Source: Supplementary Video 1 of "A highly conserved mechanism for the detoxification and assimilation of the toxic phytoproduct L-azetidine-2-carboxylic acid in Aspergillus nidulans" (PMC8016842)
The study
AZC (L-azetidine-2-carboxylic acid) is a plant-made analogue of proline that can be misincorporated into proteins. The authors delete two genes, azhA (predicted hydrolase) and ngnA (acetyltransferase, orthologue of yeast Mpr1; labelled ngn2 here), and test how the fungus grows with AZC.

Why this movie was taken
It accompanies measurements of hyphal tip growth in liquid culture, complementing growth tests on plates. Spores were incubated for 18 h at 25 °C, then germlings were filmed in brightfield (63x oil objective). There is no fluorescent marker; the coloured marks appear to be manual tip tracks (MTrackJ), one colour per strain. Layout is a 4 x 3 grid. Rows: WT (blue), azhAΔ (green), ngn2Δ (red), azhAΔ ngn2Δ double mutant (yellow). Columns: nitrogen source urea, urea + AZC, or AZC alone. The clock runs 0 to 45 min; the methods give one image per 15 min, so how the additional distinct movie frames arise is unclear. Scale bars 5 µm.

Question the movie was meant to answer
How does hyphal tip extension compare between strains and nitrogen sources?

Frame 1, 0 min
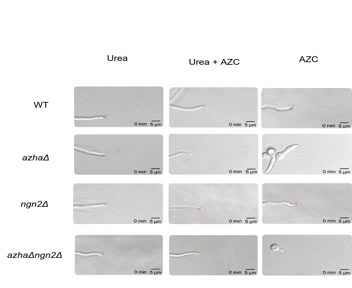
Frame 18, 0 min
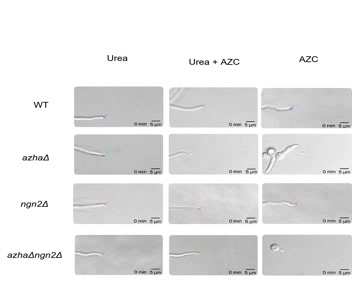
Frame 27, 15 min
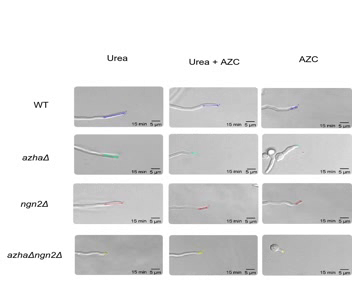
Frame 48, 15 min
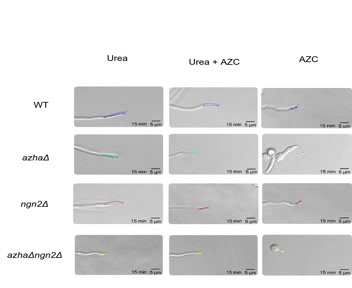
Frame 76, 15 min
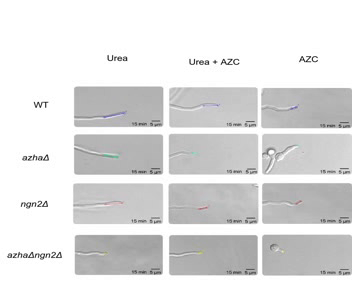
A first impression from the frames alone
The double mutant tip is much slower in urea alone than the two single deletions would predict. Seen: over 45 min in urea the tracked tips advance about 32 µm (wild type), 26 (ngn2Δ), 22 (azhAΔ) and only 6-7 (double). Calculated from these: if the single defects simply added or multiplied, the double should reach about 16-18 µm. It falls well short with no AZC supplied, so the strain defect is not purely an AZC phenotype. Established: yeast Mpr1 also acts on proline-pathway intermediates and is linked to oxidative-stress tolerance. Inference: AzhA and Ngn2 might share an endogenous substrate or a back-up role in proline metabolism. A late or slow individual, or a second-site mutation, is an equally live explanation with one hypha per condition. It also confounds any reading of the double mutant's AZC sensitivity.

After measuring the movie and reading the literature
Double mutant fungus grows slowly without the toxin
One strain of a fungus lacking two detoxifying enzymes extends its thread tips at roughly a third of the normal speed or less with no toxin present; the paper already reports and plots this, the cause is untested, and the strain is listed with an extra vitamin-requirement mutation that could contribute.

What cannot be answered comes first: why the double mutant is slow. That needs restoring either gene, independent isolates, matched markers and hyphal lengths, and metabolite measurements. None is in the movie or the paper.

The slowness itself is real. The movie has one hypha per panel and four time points. Over 45 min in urea, the double advanced 6.5-7.8 µm, against 33-34 for wild type, 21-24 for azhAΔ and 25-28 for ngn2Δ; the hyphae follow their tracks. Adding or multiplying the single defects predicts 16-18 µm. One of one filmed double hypha is thin evidence, but the paper's plot covers 271 double cells, with a median near 7.5 µm/h against about 25, 29 and 25 for wild type and the singles.

Several measurements temper this. The filmed wild-type hypha is about 1.7 times faster than the published mean, so the movie exaggerates the gap. The singles are near wild type by median, but azhAΔ has a lower bottom quartile, and the fastest double tips reach about 32 µm/h. The filmed double tip in urea plus AZC moves nearly as far as in urea, so the movie understates the AZC effect plotted in Fig 1B.

It is not new. The Results state that the double is significantly slower in urea than wild type or either single, and likewise in ammonium and glutamate, and suggest a role in 'hyphal polar growth or germination'. Fig 1A also shows an altered colony on urea.

The reader's shared-substrate idea has a lead: yeast Mpr1 acetylates a proline intermediate and lowers reactive oxygen. Evidence here is mixed. Uninduced gatA is raised in the double without AZC, but more so in ngnAΔ, which grows normally. ngnA is barely expressed in urea. The text says proline induces neither gene, though Fig 2C shows a modest ngnA rise.

The strain table offers an equal rival. The double, made by crossing, is listed with pantoB100 and yA2, absent from the listed singles; pantothenate auxotrophy makes growth dose-dependent in a related mould. Against that, media were supplemented and the double resembles the singles on GABA plates. The pictured double also looks green where yA2 predicts yellow, so the listing or picture needs checking.

I rate genetic interaction and background about equal. The claim I keep is narrow: this double strain, under these conditions, grows slowly without AZC, as the paper already says.

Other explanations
1. Strain background or marker (about 45%). For: Table 1 lists the double, made by crossing, with pantoB100 and yA2, which neither listed single carries; the singles carry nkuAΔ::argB pyrG89 argB2. Vitamin auxotrophy makes growth depend on supplement dose: A. fumigatus panA deletion. Against: media were 'appropriately supplemented'; the double resembles the singles on GABA and roughly on L-Pro plates but differs on urea, not what a general vitamin shortage predicts; photos are cropped and judged by eye. Also, the pictured double looks green although yA2 prnBΔ strains look yellow, so the listed genotype or the pictured strain is uncertain, which weakens any use of the table. 
2. Late germination or shorter hyphae (within the remaining 10%). For: apical speed commonly rises as germlings lengthen (established knowledge); the paper names germination as an alternative. Against: the filmed double hypha runs off the left edge of its crop like the others, but true length is unseen, so untested. 
3. One unlucky slow hypha: unlikely, given n = 271. 
4. Track, scale or splice artefact: rejected.

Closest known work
Nearest is PMC8016842 itself (opened): same strains, medium and result, with population numbers. What is left as new is only the additive/multiplicative arithmetic and the note on unmatched strain markers; no new biology is shown. PMC3359278 (opened): yeast Mpr1 acetylates P5C/GSA and lowers ROS; a lead for mechanism, but yeast, under stress, no hydrolase partner. PMC6068542 (opened): A. fumigatus panA deletion needs pantothenate; different species and allele. PMC10817288 (abstract only): A. nidulans proA5 and argB2 auxotrophs need more arginine/proline under nitrosative stress. PMC7718759 (abstract only): yeast AZC chemical-genetic screen, no AZC-free double mutant in the abstract.

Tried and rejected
Splices or repeats as the cause (four real time points only). Threshold dependence: urea totals agree within about 20% across four thresholds, but WT urea+AZC does not (31-45 px) and is not used. Single-cell outlier (n = 271). Single-mutant slowness in urea as a population effect (medians near WT; though azhAΔ has a lower bottom quartile). Raised uninduced gatA as an explanation: does not track growth, being highest in ngnAΔ. Eight literature searches gave no independent report of an AZC-free azhA/ngnA growth phenotype. Apparent acceleration of the double (steps of 3, 4, 4-6 px) is at the resolution limit and was not pursued.

